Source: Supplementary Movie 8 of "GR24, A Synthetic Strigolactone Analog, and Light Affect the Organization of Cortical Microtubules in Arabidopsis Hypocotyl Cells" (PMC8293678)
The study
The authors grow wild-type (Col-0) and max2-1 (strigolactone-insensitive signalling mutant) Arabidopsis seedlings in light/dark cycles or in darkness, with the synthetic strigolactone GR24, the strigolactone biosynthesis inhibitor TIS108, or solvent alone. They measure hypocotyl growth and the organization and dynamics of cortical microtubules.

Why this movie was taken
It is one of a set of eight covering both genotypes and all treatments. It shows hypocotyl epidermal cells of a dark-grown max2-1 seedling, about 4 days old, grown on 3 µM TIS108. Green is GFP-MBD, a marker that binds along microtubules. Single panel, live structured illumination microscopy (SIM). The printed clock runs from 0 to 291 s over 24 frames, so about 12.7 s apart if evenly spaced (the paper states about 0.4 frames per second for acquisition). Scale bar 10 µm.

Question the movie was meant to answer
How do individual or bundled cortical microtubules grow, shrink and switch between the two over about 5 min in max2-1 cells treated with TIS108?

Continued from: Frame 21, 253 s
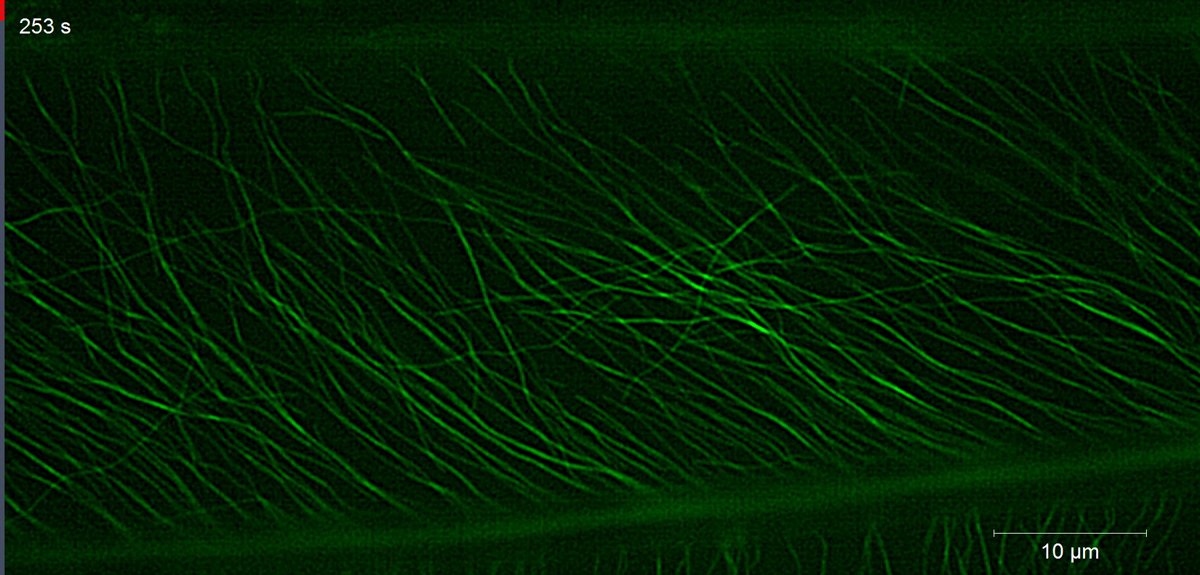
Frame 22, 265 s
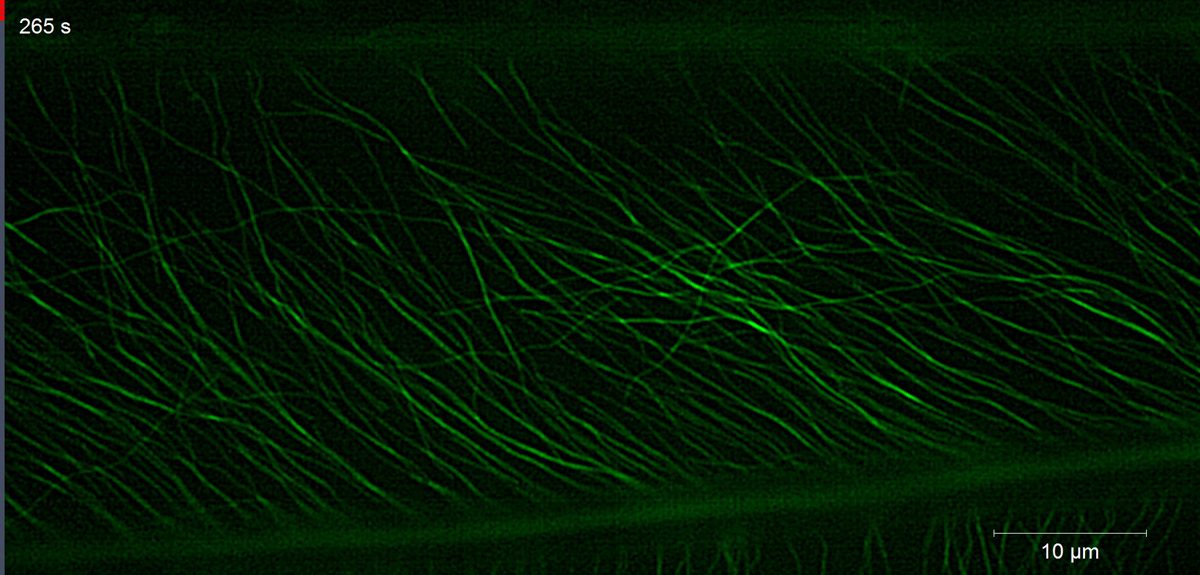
The steep mid-cell microtubule keeps polymerizing after crossing the oblique one, so the encounter had no lasting effect on its growth. Its upper end advances about 1 µm in 12 s, near 5 µm/min and similar to its rate before contact, and it now reaches a nearly longitudinal filament above. The two seem to form a continuous line, but part of that filament was already present at 253 s, so this is an encounter, not yet evidence of turning or bundling.

Higher among the oblique microtubules, one bright stretch now ends abruptly, with only a fainter filament continuing for about 3 µm toward the main bundles. One overlapping member has probably shortened while its partner remained; severing would look similar.

A faint stretch also links the upper tip of the steep bundle beside the looser region to an oblique microtubule. The same thin path was already faintly visible at 227-240 s, so it is existing polymer, probably a single microtubule left beyond the bundle's tip. The oblique framework holds.

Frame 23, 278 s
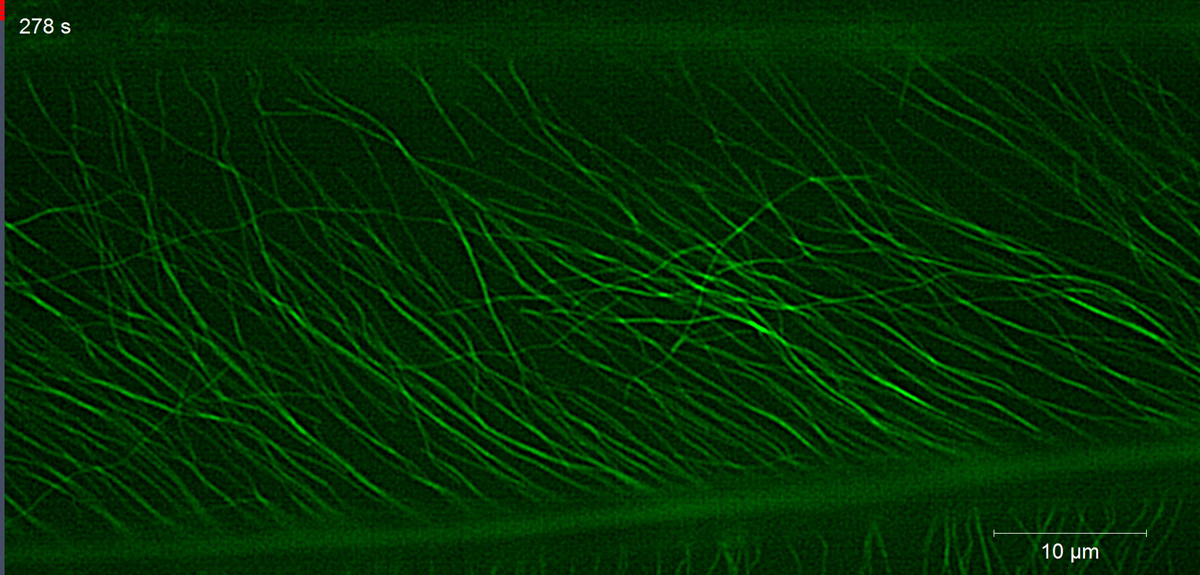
This max2-1 cell is still starting and extending discordant microtubules under TIS108. In the looser region, a new filament about 2 µm long appears on the flank of a steep microtubule, where none was visible at 265 s. In other Arabidopsis cells, γ-tubulin complexes start branches on existing microtubules, usually near 40° [PMC10095967]. Its angle here is wider, nearer 65°, so branched nucleation is likely, but a free microtubule attaching to the cortex could look the same. Close by, a filament crossing the oblique ones extends about 1 µm. The short microtubule near the upper side wall, which had shortened by 253 s and then barely moved, now regrows about 0.9 µm into the cell along the same line, near 4 µm/min, so it has been rescued.

In mid-cell, the nearly longitudinal filament reached by the steep microtubule is about 2.5 µm shorter at its far end, probably by depolymerization, though the brighter background could hide a faint tip. The steep microtubule now merges with it, so turning or further growth cannot be separated. The oblique framework holds.

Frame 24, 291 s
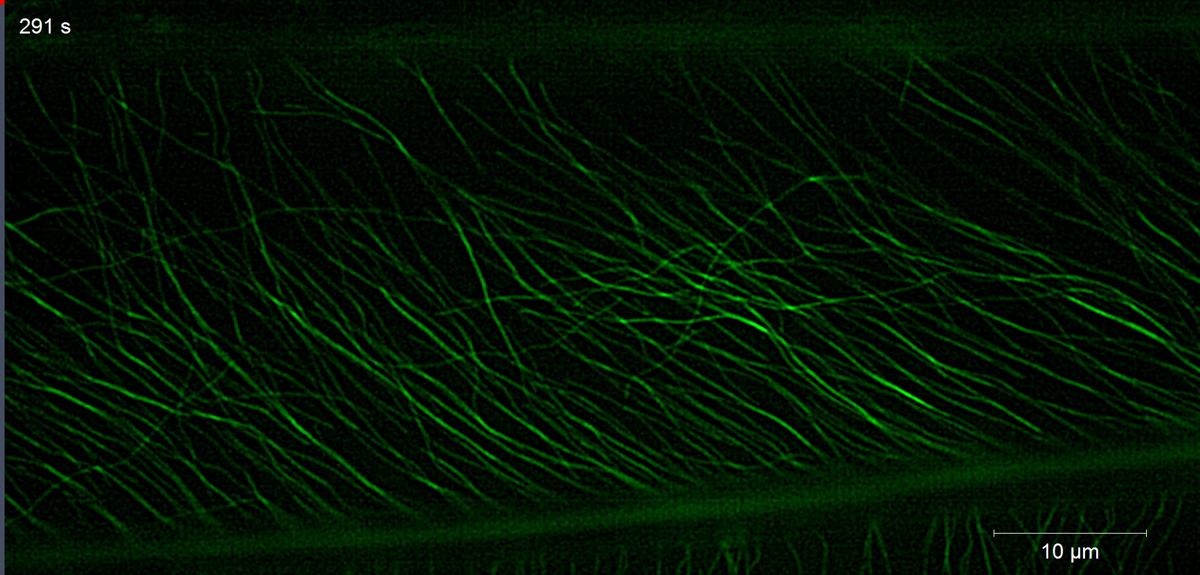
Catastrophe continues to the end of the movie. A thin, obliquely aligned microtubule near the upper side wall, whose growing end had reached a brighter neighbour by 240 s and rested there, loses about 4-4.5 µm between 278 and 291 s, roughly 20 µm/min. The rest of it stays visible under the darker background, so this is real shortening rather than fading. The short microtubule whose path meets it keeps regrowing, adding about 0.8-1 µm into the cell, near 4-5 µm/min, consistent with continued plus-end polymerization after rescue. In mid-cell, the nearly longitudinal filament met by the steep microtubule stays short, which supports real depolymerization at 278 s, probably followed by a pause.

In the looser region, the probable new branch persists, and a thin discordant filament still spans several oblique microtubules, so its crossovers have not led to clear severing here.

Across the movie, growth, pause, catastrophe and rescue all occur while the oblique framework persists, so individual turnover did not require reorientation of the array. This movie alone cannot show whether max2-1 or TIS108 altered those rates; that needs the matched genotypes and treatments.

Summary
Cortical microtubules lie beneath the outer membrane of this hypocotyl cell, where they are known to guide cellulose synthesis. GFP-MBD shows their polymer turning over at individual ends while the mainly oblique array persists from 0 to 291 s. Visible ends mostly grow at about 3-6 µm/min and shorten much faster. Two nearly longitudinal microtubules in the looser region collapse at 13-38 and 25-63 s. A steep mid-cell end shortens by 63 s, lengthens by 101 s and collapses at 126-139 s; new polymer rises from the stump, meets an oblique microtubule at 215 s, crosses it by 227 s without a visible stop, and merges with a nearly longitudinal filament after 265 s. Near the upper side wall, three nearly longitudinal microtubules collapse at 113-126, 151-202 and 177-189 s, and one of them regrows from 202 s. About 11 µm of a long mid-cell microtubule vanishes at 227-240 s. A probable branch appears at 278 s. The brightest bundles largely keep their paths, so turnover is easiest to see in microtubules crossing the main alignment.

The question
The movie answers this largely, in kind though not in frequency. Individual ends grow, pause, undergo catastrophe and are rescued. Growth can last: one end near the upper side wall advances about 7 µm from 126 to 265 s at about 3 µm/min. Collapses run at about 14-40 µm/min, with rates averaged over 12-13 s steps and so often lower limits. Two rescues are clear because growth resumes on the same line: a nearly longitudinal microtubule from 202 s, and a short one that shrinks at 240-253 s and regrows by 278-291 s. Regrowth from the steep stump may instead be new nucleation. One bundle tip grows by 202 s and shortens by 227 s, but exchange inside bundles is hidden. Reliable switching frequencies need faster sampling and many ends, and effects of max2-1 or TIS108 need the matched movies.

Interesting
First, the regrown steep microtubule does not retrace its old course: by 164 s it already leans about 25° more toward the cell's long axis. Its lost track may leave no lasting guide, or new polymer may have been nucleated at the stump. The course change is fairly certain, its cause is not. Imaging a plus-end marker with a γ-tubulin complex marker would separate them.

Second, at least three collapses near the upper side wall follow contact with another microtubule (151, 177 and about 240 s), whereas the steep mid-cell end passes its obstacle and keeps growing. Encounters precede about 87% of catastrophes in Arabidopsis cotyledon and leaf cells [PMC4715342], so contact may trigger them here. Confidence is moderate, since a crowded array makes chance contacts common. Scoring many encounters by angle and outcome would test it.

Third, a long, nearly longitudinal filament in the looser region grows across many oblique microtubules and remains visible throughout. Severing at these crossovers may be infrequent, though fast repair would look similar. Confidence is low to moderate. Katanin imaging and crossover lifetimes in Col-0 and max2-1, with and without TIS108, would test this.

